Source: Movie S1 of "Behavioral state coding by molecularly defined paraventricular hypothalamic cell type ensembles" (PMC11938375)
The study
The authors image calcium in many single neurons of the paraventricular hypothalamus (PVH) in awake, head-fixed mice during several behavioural tasks, then measure marker gene expression in the same cells by multiplexed RNA FISH, to ask how activity relates to cell type.

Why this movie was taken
It illustrates the in vivo recording. PVH neurons express the calcium sensor GCaMP6m regardless of subtype and are imaged by two-photon microscopy through an implanted GRIN lens. The top two rows are eight imaging planes, apparently one volume (the paper gives 80 to 240 µm below the lens). Grey appears to be GCaMP fluorescence; the colour overlay is per-pixel ΔF/F (0 to 80%, dark purple to yellow) relative to each pixel's low-percentile baseline. The bottom panels are camera views of the mouse, from the front and the side. The text cites the movie beside fear retrieval, in a list that also includes eating, drinking and hormone injections; which task or tasks are shown is unsure. No clock or scale bar; playback speed is not stated.

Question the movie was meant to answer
Does calcium in individual PVH neurons change during the recording, in which cells and planes, and how does this relate in time to what the mouse is doing?

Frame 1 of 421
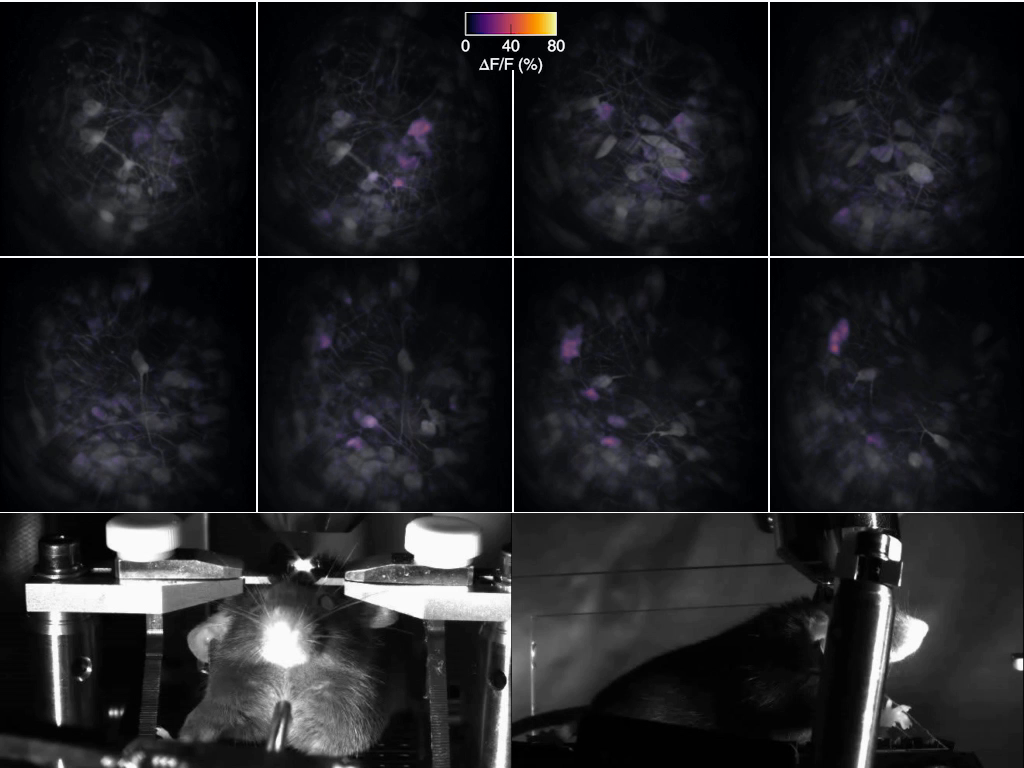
The paraventricular hypothalamus packs intermingled neuroendocrine and projection neurons into a small nucleus beside the third ventricle. From other work, its neurons release CRH, oxytocin, vasopressin, TRH or somatostatin, among others, and coordinate stress hormones, appetite, fluid balance and autonomic output. When these neurons fire, calcium enters through voltage-gated channels and binds GCaMP6m, whose fluorescence rises quickly and decays over about a second or more, so it reports spiking indirectly and smoothed in time. Because the sensor is expressed regardless of subtype, the recording can ask which neurons respond together as the awake mouse behaves; identity comes later, from RNA FISH.

At this moment the population is mostly near baseline. Many somata, some with long, sparsely branched processes, show resting GCaMP fluorescence but little ΔF/F. A minority sit modestly higher, at roughly 20–40%: a small group in the second plane, a few in the sixth, and a cell or tight cluster at matching positions in the seventh and eighth, probably the same somata cut twice. This scattered pattern suggests ongoing, cell-specific activity rather than a shared response, though one frame cannot separate a rising transient from a decaying one. The mouse is crouched with its head fixed. A metal tube points at its mouth like a drinking spout but is held well clear of the snout, so no task event is identifiable yet.

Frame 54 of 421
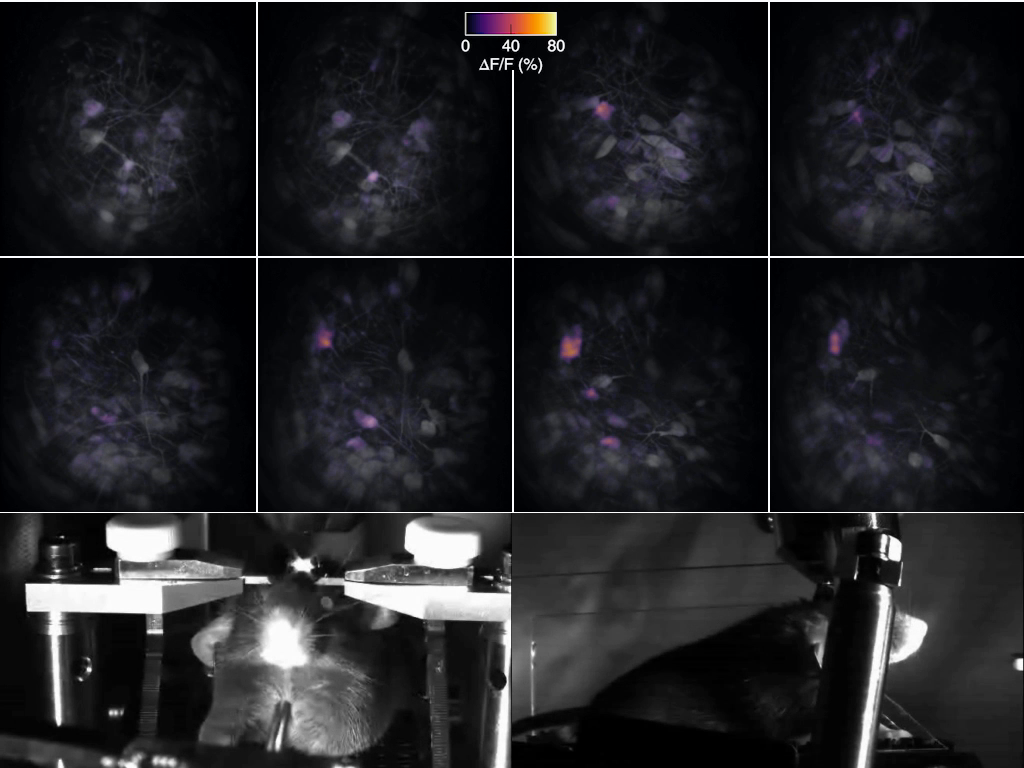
Different PVH neurons are moving in different directions, which supports the earlier reading of cell-specific activity. The cell or tight cluster already raised in the two deepest planes climbs unevenly over some 20 frames, to roughly 50–60% in the seventh plane, and then holds. It rises at the matching position in the sixth too, so it probably spans three planes. Because the rise builds up and then persists, sustained or repeated firing that keeps calcium entering faster than it is cleared is more likely than one brief burst.

A soma in the third plane dips, then rises late to about 40%, with a weaker rise at the matching place in the fourth. Meanwhile the small group in the second plane drops within a few frames, partly recovers in one cell, and ends low. Opposing changes argue against whole-field motion or brightness drift.

The mouse lowers or withdraws a forepaw at about frame 20, just as the deep cluster starts to climb. One such coincidence cannot tell a movement-related response from chance, and no task event is visible.

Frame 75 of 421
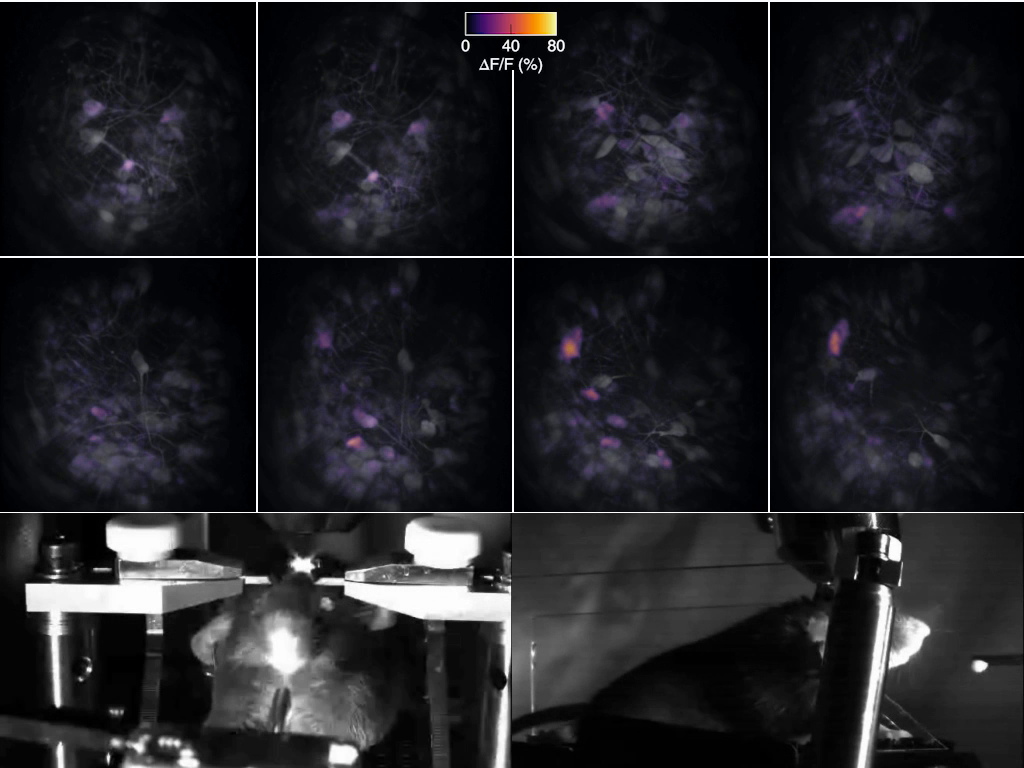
A broader set of PVH neurons takes up calcium just as an object reaches the mouse. Until then the interval is quiet: the third-plane soma falls back from its peak, as expected when firing slows and calcium is cleared, while the deep cluster fluctuates but stays raised.

At the end, a rod with a bright tip advances toward the mouse's face, and its head and forebody shift. Together with this, paired somata in the first two planes reach roughly 25–35%, a soma in the sixth climbs to about 50%, and others rise in the fourth and seventh. This is the first change shared across depths. It probably reflects arousal, sensory detection or anticipation of whatever the rod delivers, perhaps food or fluid, but these cannot yet be separated.

Brain motion is a real alternative: the deep cluster dims in the sixth plane while staying bright in the two below, as a small axial shift could produce. If the rises outlast the movement, neural activity becomes more likely.

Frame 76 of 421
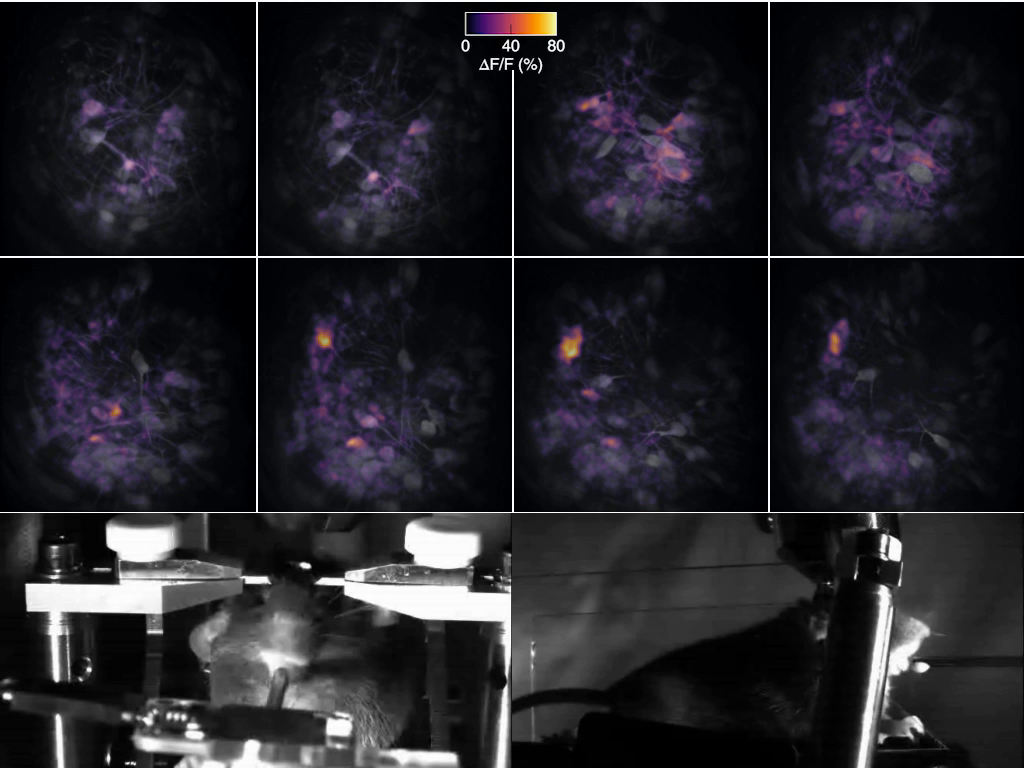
Calcium rises across more of the PVH as the rod reaches the mouse's mouth and the mouse puts its tongue out toward the tip. The rod therefore behaves as a drinking spout, although the frames cannot show whether fluid is delivered or swallowed. A forepaw comes forward at the same time. The response now includes dendrites and surrounding neuropil as well as somata: branched processes brighten in the first four planes, and many small patches do so in the third to sixth. The deep cluster climbs to roughly 60–70% in the sixth and seventh planes. Orofacial input, licking and arousal now coincide, so any of them could drive the rise.

The recruitment is selective, since several bright resting somata, including the fifth plane's long-process neuron, stay near baseline.

Motion remains a serious confound. Somata of the sixth plane now appear more strongly at matching positions in the fifth, while several in the seventh fade, as an axial shift would produce; crescent-like signal beside unresponsive third-plane cells also suggests displacement. A signal that persists once the mouse settles would favour firing.

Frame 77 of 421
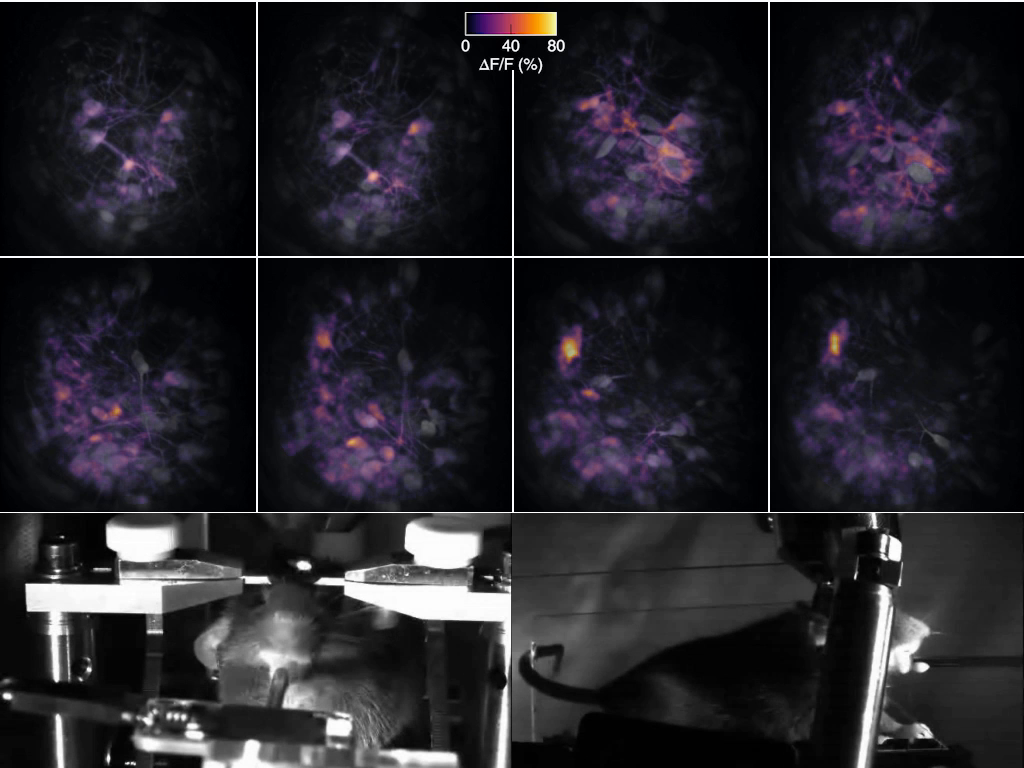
PVH recruitment is still spreading as the mouse licks at the spout and moves its whole body. Its tongue projects toward the rod tip, it stretches a forepaw forward, and its tail lifts and curls, so drinking or an attempt to drink comes with an aroused, effortful state; struggling could add to the body movement.

A soma near rest in the first two planes now joins, along with the thick process leading from it. Dendrites strengthen in the third and fourth planes, and several clustered somata brighten in the sixth. Dendritic calcium could come from synaptic input or from spikes invading the dendrites.

The fifth and sixth planes now hold or gain signal together rather than exchanging it, so axial shift alone explains the response less well. It is not excluded: the deep cluster dims in the sixth plane yet stays bright in the two below, as it did earlier. Several bright resting somata remain unresponsive, including the fifth plane's long-process neuron, so recruitment remains selective.

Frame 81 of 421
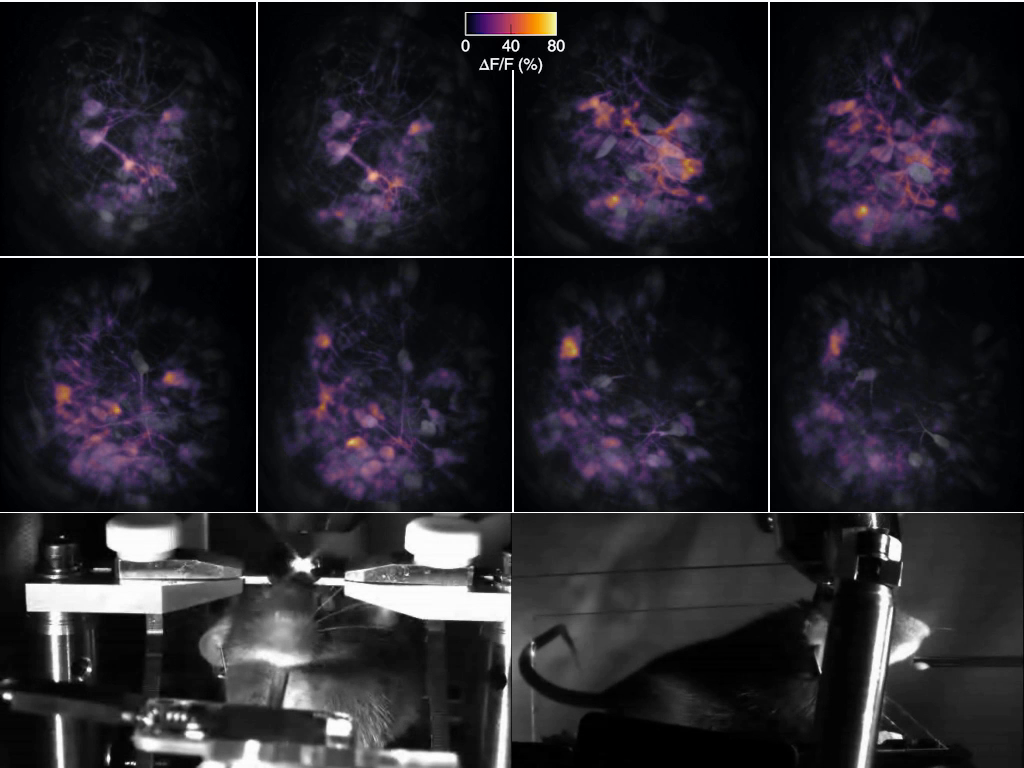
PVH recruitment is now being redistributed: many neurons keep gaining calcium while the deep cluster, the strongest responder until now, begins to fall. A soma low in the third plane and its match in the fourth climb to roughly 60%, two somata on opposite sides of the fifth reach about 55–60%, and dendrites thicken with signal in the third, fourth and sixth. The deep cluster first recovers in the sixth plane, then declines there and in the seventh and eighth. Because all three planes end lower together, slowing firing and calcium clearance explain this late fall better than axial shift.

The mouse keeps licking for the first part of the interval, then draws its tongue in, leaving the rod tip just below and apart from its mouth. It also draws its forepaw back early and holds its tail raised. Calcium that keeps rising after the reach and the first licks favours a sustained neural response, probably to the spout, its contents or the arousal around it, over a movement artefact. Swallowing cannot be seen, and the fifth plane's long-process neuron remains unrecruited.

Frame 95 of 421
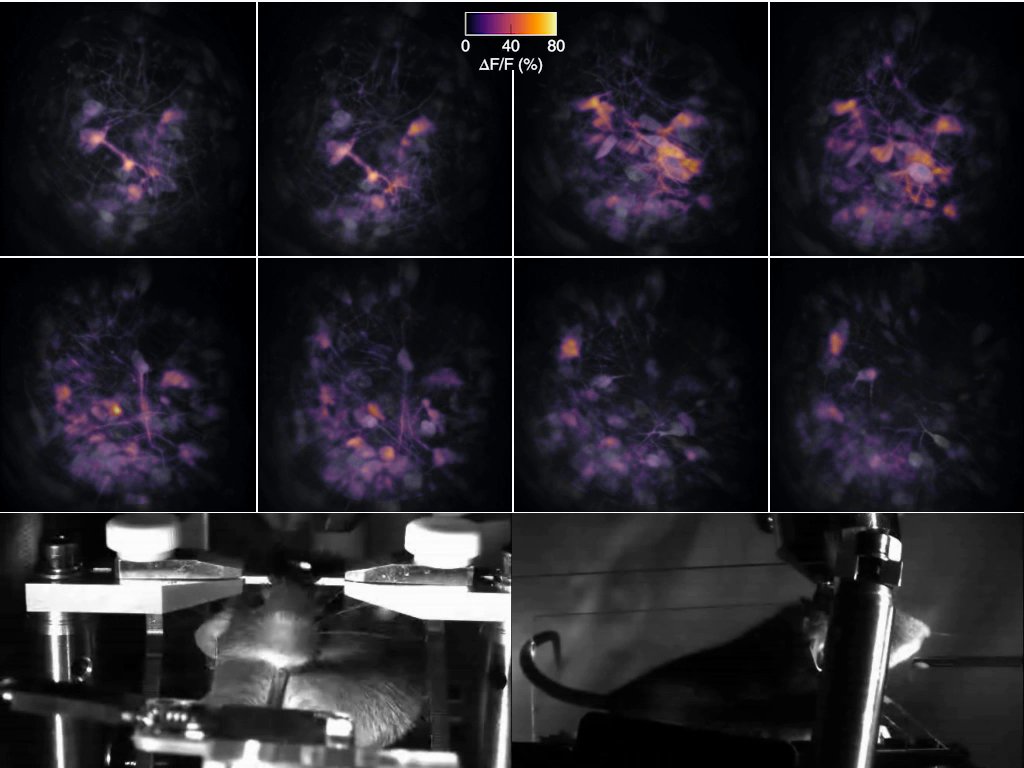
The PVH response peaks early in this interval, then passes between neurons rather than spreading further. The low soma in the third plane and its match in the fourth, among the strongest before, lose much of their signal, and the deep cluster fades in the sixth plane while fluctuating in the seventh. Over the same interval calcium builds in other somata: central and lateral cells of the fourth plane, the upper lateral soma shared by the second and third, and a small neuron in the eighth. Early responders that fall while later ones rise suggest different response kinetics, perhaps reflecting different inputs or cell types.

The fifth plane's long-process neuron, unrecruited until now, joins late: its process reaches roughly 35–40% while its soma rises only weakly. Synaptic calcium entry, or the larger surface-to-volume ratio of a thin process, could explain that gradient, though crossing neuropil may contribute.

The mouse, its tail still raised, goes on licking: its tongue meets the spout again and again, and its snout and whiskers are moving. The shared activity therefore accompanies repeated contact with the spout, and drinking, taste, orofacial input and arousal remain tied together. The slow exchange between cells is hard to produce by brief licking movements alone.

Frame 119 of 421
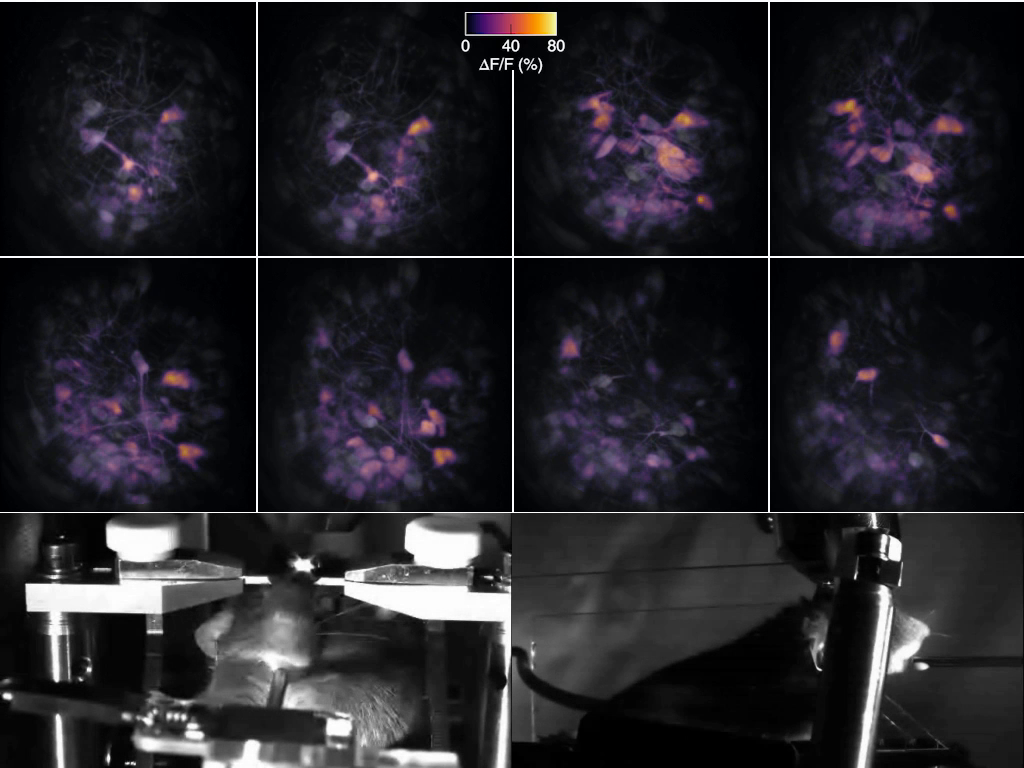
PVH activity is settling out of dendrites and neuropil into a more limited, mostly lateral set of somata. The early-recruited neuron in the first two planes gradually loses calcium, and dendrites fade in the third and fourth. Meanwhile, a cell or stack of cells at matching lower lateral positions in the fifth and sixth planes builds to about 30–40%, and the upper lateral somata of the first five planes stay strong. Waning dendritic calcium with persistent somatic calcium probably reflects slower somatic clearance, or firing confined to fewer cells.

In the final frames several cells change at once. The lower lateral stack jumps to roughly 55%, two eighth-plane neurons brighten to about 45%, and the early neuron of the first two planes dips sharply. The lower of the eighth-plane neurons had been at baseline until then. Such opposite steps coincide with a lick and a body movement, so a small displacement may contribute.

The mouse still licks, but less often, with single tongue contacts separated by pauses, and it lowers its tail near the end. A falling population signal alongside sparser licking fits waning drinking drive or arousal, or adaptation to the spout.

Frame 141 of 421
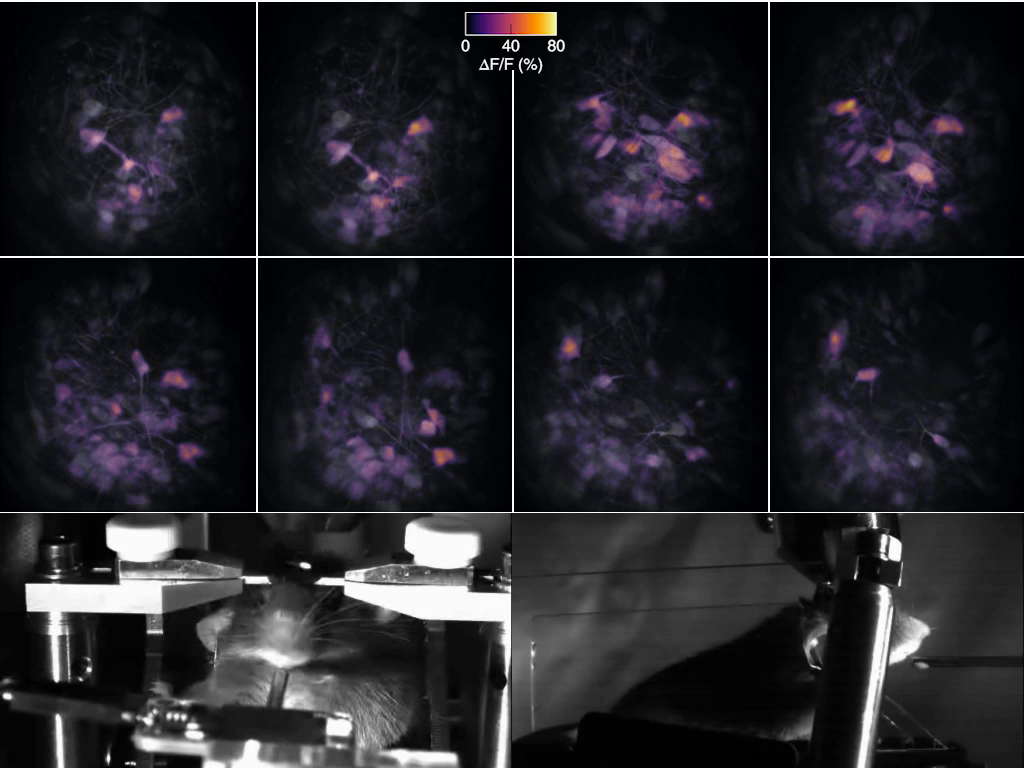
The PVH response is contracting: many neurons are clearing calcium faster than they admit it, while a few keep firing or are newly recruited. The fall is uneven and interrupted by a partial, population-wide recovery midway. The clustered sixth-plane somata and both lateral somata of the fifth end weaker, and a small lower lateral cell shared by the third and fourth loses about a third of its signal. A central fourth-plane soma with a match in the third climbs to roughly 55–60%. The lower lateral sixth-plane soma fluctuates but stays high. The early neuron of the first two planes recovers from its brief dip. Continued input to selected cells, or slower adaptation in them, could explain this.

The two eighth-plane neurons fade, brighten again midway and fade once more, which looks like intermittent firing but does not yet amount to lasting recruitment.

The mouse's tail drops early and stays down. Its tongue reaches the spout in the middle of the interval and once more shortly before the end, so it is still trying to drink, but in isolated licks. The shrinking calcium could reflect waning drive or arousal, or adaptation to the spout.

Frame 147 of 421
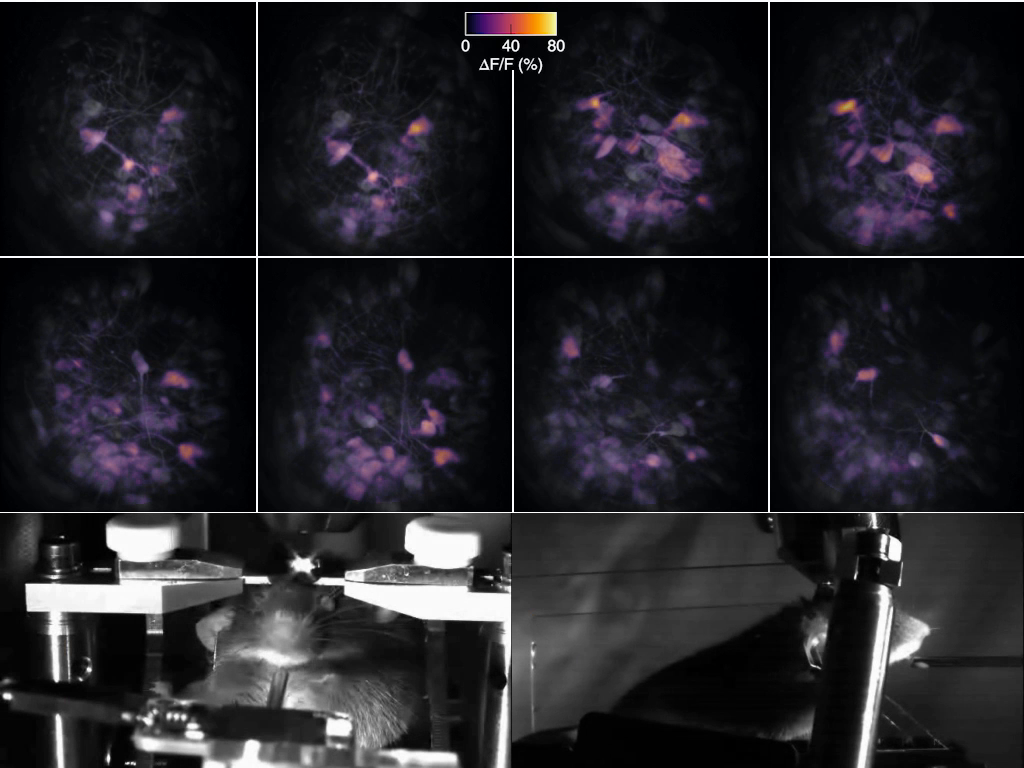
PVH neurons continue turning over individually while the population response changes little. The lower lateral cell or stack in the fifth and sixth planes briefly gains calcium, then falls, as a short bout of firing followed by clearance would produce. The central fourth-plane soma and its third-plane match lose signal, so their earlier climb was not lasting, and the deep cluster weakens again in the seventh plane. Meanwhile an upper lateral third-plane soma strengthens.

The two eighth-plane neurons brighten again together, to roughly 40%, and the gain lasts through much of the interval. Recurrent firing under shared input is possible, but the lower one dims slightly at its seventh-plane match, so axial shift remains an alternative.

The mouse keeps its trunk still, but its snout and jaw go on moving beside the spout and its mouth opens toward the tip near the end. No tongue contact is clear, so it is between licks or losing interest, and these transients have no obvious behavioural trigger.

